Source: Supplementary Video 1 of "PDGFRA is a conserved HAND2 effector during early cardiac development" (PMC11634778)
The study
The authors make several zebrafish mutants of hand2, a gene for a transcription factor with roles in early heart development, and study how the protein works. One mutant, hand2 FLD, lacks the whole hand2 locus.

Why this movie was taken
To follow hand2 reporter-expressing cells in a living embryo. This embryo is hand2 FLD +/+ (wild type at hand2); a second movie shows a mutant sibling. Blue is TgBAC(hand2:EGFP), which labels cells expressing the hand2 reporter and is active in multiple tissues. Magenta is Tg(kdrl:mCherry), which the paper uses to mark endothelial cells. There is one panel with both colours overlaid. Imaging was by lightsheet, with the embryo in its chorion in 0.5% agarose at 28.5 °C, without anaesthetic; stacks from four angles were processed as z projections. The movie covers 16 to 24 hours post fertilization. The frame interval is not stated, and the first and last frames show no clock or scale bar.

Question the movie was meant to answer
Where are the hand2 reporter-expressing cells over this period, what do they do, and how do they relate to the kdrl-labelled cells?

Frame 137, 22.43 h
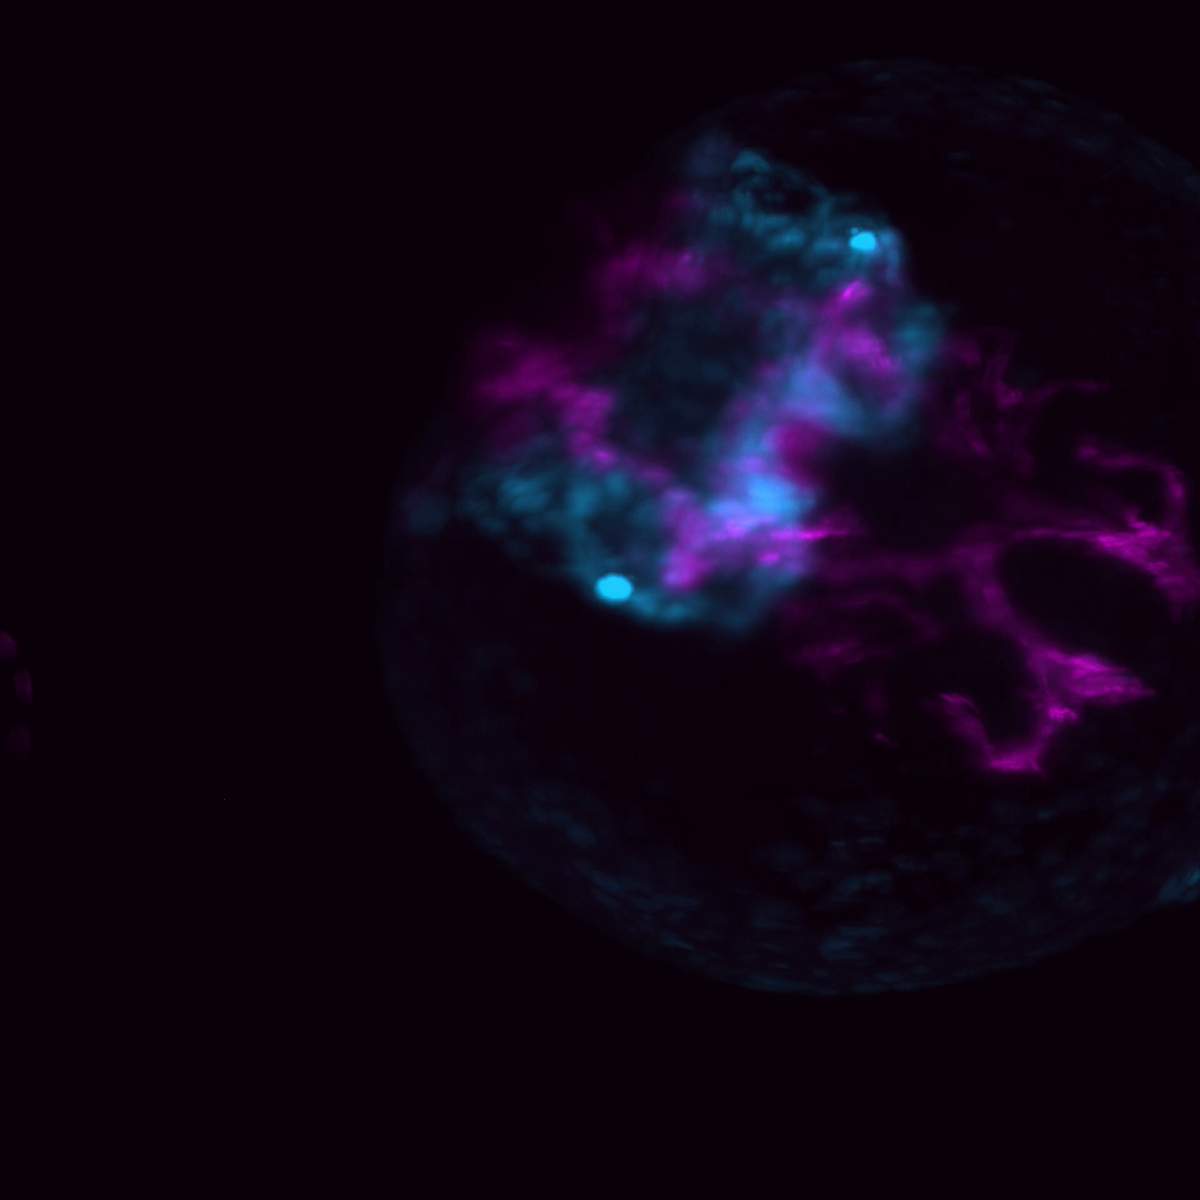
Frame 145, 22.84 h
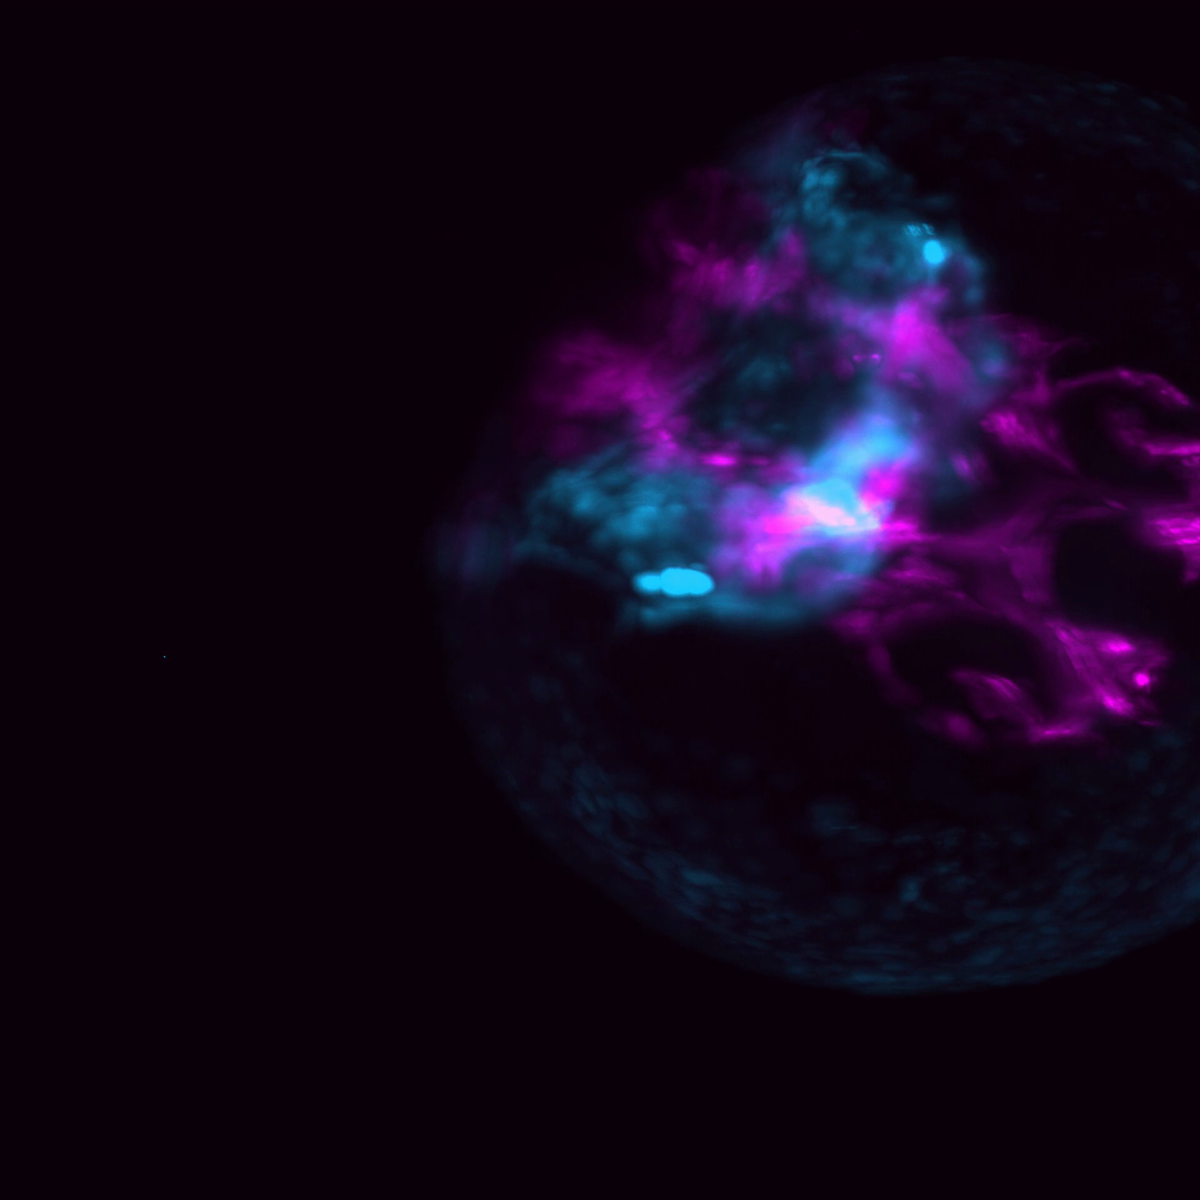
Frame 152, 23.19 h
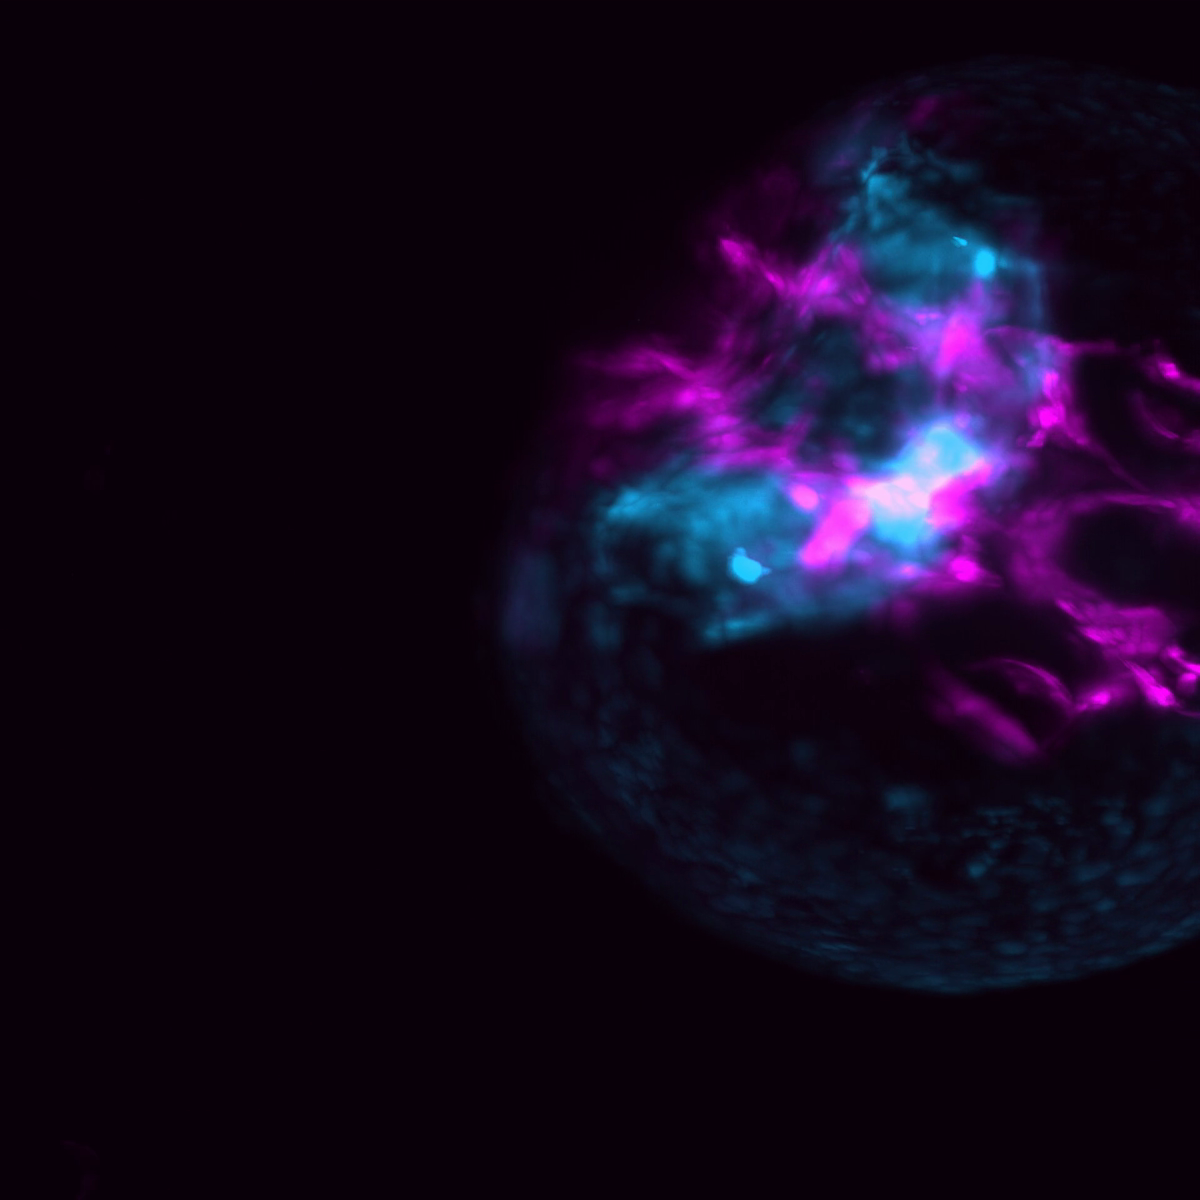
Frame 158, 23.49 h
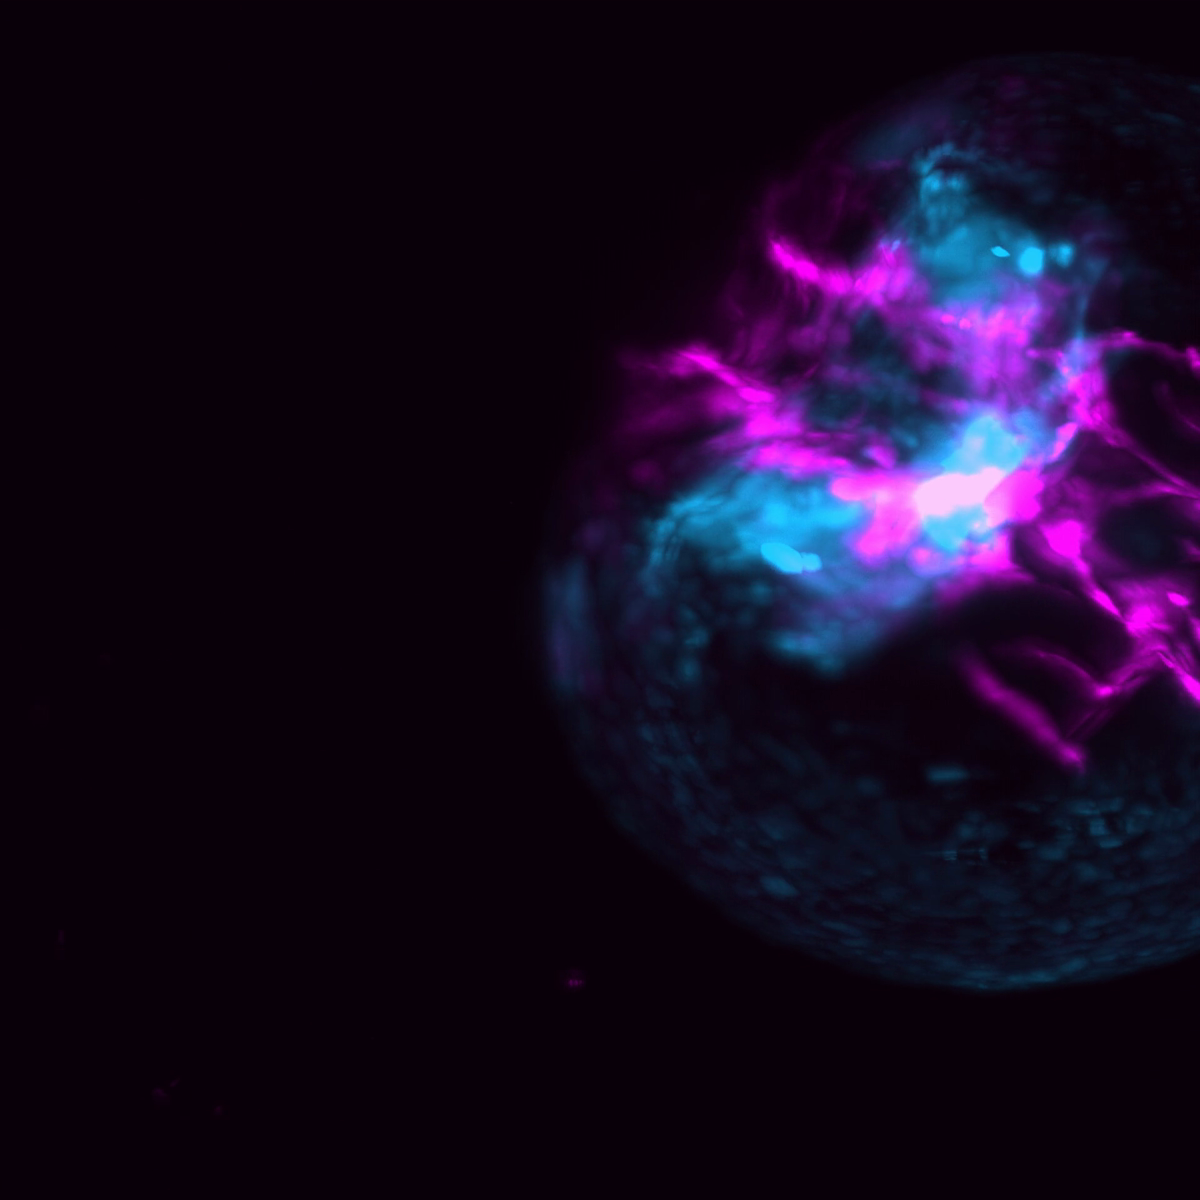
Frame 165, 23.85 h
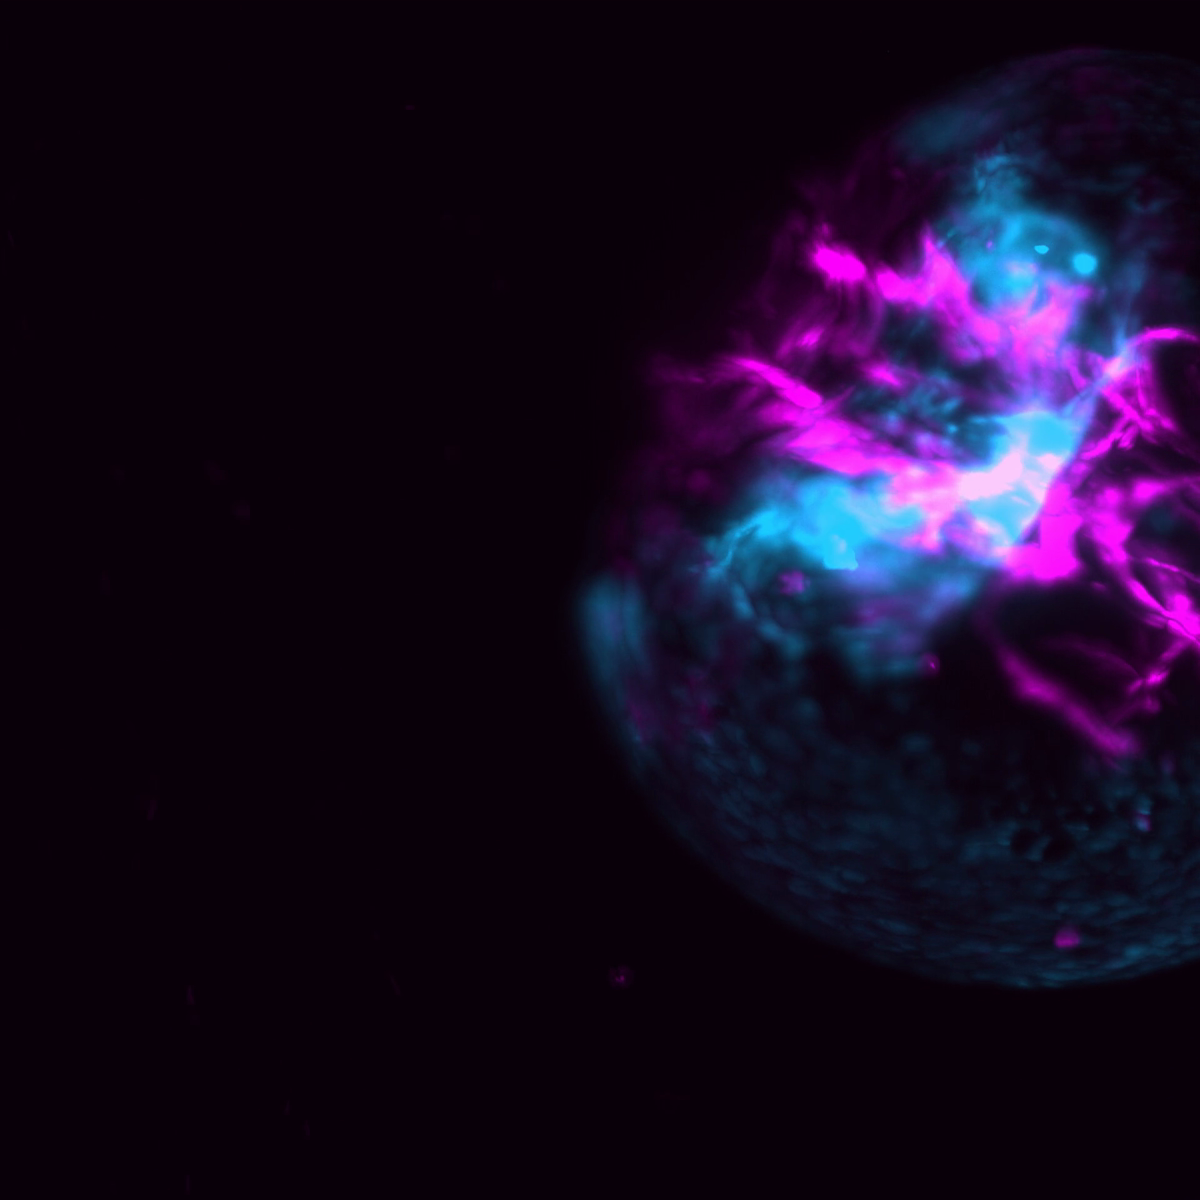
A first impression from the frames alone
The endothelial strand first crosses the cardiac bar obliquely, with a limb on each side, before it looks like a core. Seen: near frames 145-154 two mCherry-rich limbs leave opposite sides of the EGFP bar near one end and meet in a double-signal zone, so the endothelial path runs across the bar rather than along it. Only afterwards does the overlap lengthen along the bar. Known: endocardium comes to lie inside the myocardial cone as it tilts and extends. Inference: the limbs may be early inflow and outflow sides of one endocardial strand, threaded through or under the cone before tube extension. The geometry is more specific than an inner core wrapped by myocardium, but a vessel passing above or below the bar would project the same way.

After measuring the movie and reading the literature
Endothelial bridge comes before the bar it crosses
In one flattened movie of a normal zebrafish embryo, a vessel-like strand does appear to cross the young heart bar at an angle, but an endothelial bridge already spanned the midline, roughly along the future bar, before the two heart halves joined, which fits the known order in which the heart's inner lining arrives before the muscle closes around it.

Before the zebrafish heart is a tube, two sheets of heart-muscle precursors move to the midline and close around endocardial cells. The first reader saw an endothelial strand cross the fused hand2:EGFP bar obliquely, with a limb on each side, and suggested that this arrangement comes first and becomes a core later.

What cannot be tested comes first. There are no unprojected stacks, so nothing here shows whether the strand goes through, over or under the bar. There is one wild-type embryo and no repeat. The mutant sibling has no bar, and its unfused fields also show double signal, so overlap does not by itself mean threading.

The file plays the same 56 time points three times, as EGFP, mCherry and merge, so the window is about 20.7-22.5 hpf and each channel can be examined alone.

The crossing is in the picture. In 6 of 6 sampled frames, mCherry around the bar lies 37-54 degrees off the bar axis, with peaks on opposite sides. Bleed-through is unlikely, because a bright EGFP dot is nearly dark in mCherry. Up to 59% of the bar's EGFP pixels are clipped, so overlap extents are approximate.

It is not the first arrangement. At 16.7-18.0 hpf, in 10 of 10 frames, mCherry spans the midline while EGFP does not; EGFP fills the gap at about 19.5-20.2 hpf. That bridge lies at 61-72 degrees in 8 of 8 frames, within about 20 degrees of the later bar. Tracked backwards, the left limb leads to the lower corner of this network and the right limb to the upper end of the bridge; the line joining them turns from about 51 to 19 degrees by 21.7 hpf. The right track has a weak step, and a third arm could not be tracked.

Whether a core forms afterwards is undecided. Overlap along the bar rises from 48% to 84% inside the window, dips to 69%, and is 76-91% later. Inside a bright-core mask, late mCherry lies within 12 degrees of the bar, which favours the first reader; around the bar it stays oblique, which does not.

The best explanation is a known sequence: an endothelial bridge arrives first and hand2-expressing tissue closes over it. The order is seen in this embryo. That the bridge is endocardium is inferred from PMC5374395 and PMC9148566. The cause of the turn and the fate of the limbs are untested. The source passages and figures examined do not describe the geometry.

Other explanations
1. Head or pharyngeal vessels passing above or below the bar, unconnected to endocardium (about 18% as the main explanation; may contribute). For: z projection, dense vessels to the right, a third ring peak that is not tied to the node, and double signal at unfused fields in the mutant. Against: both limbs track to the midline bridge in 2D.
2. One endocardial strand threaded through the cone with inflow and outflow limbs (about 7%). For: two opposite exits, and both limbs arise from one bridge, which is better support than I had at first. Against or missing: no depth, no limb followed forward to an inflow or outflow vessel, and the oblique arrangement is not the first one.
3. Bleed-through: disfavoured by the bright-dot control. Clipping: real, limits every overlap extent.
4. Reporter co-expression in endocardium: possible, since the paper says reporter cells contribute to it; not separable here.

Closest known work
Nearest: PMC5374395 (passages opened). Same: flk1+ endocardial precursors reach the midline slightly before myocardium, form a ring at 20 hpf, then elongate and move left at 22-24 hpf, with myocardium fusing around them. Different: in situ, not live two-colour; no crossing angle.
PMC9148566 (passages opened). Same: kdrl+ endocardial progenitors migrate from 15 hpf and form the endocardial core of the cardiac disc by 20 somites. Different: no hand2 reporter, no limbs.
PMC10560569 (passages opened). Same: myocardial cells move towards endocardium already at the midline; cone tilts after 20 hpf. Different: no oblique strand in the passages read.
PMC10651176 (opened for 'endocard'): only a reference matched. Bussmann et al. 2007, cited by these, could not be opened.
Left as new: only a projected turning of the bridge relative to the EGFP bar, in one embryo.

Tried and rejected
- 60%-of-peak bar mask: only the lower blob at k=24-30, merged with the lateral field from k=46. My earlier statement that the oblique path persists to the end relied on it and on viewing; with the bright-core mask it is undecided, so it is withdrawn.
- In-bar axis of 1-12 deg at k=34-44 is mask- and threshold-sensitive (bright-core mask gives 33-49 deg); the disk and ring outside the bar are used instead.
- Third arm as part of the node: tracking failed, claim withdrawn.
- First bright-spot finder jumped to a lateral dot at k=20,22,23,25.
- Automatic two-field corridor: wild type 0.84, 0.63 at k=14, 22 against mutant 0.07-0.23 (9 of 9), but wild-type field pairs were misassigned at most other frames, and views differ; replaced for wild type by a check, no mutant claim made.

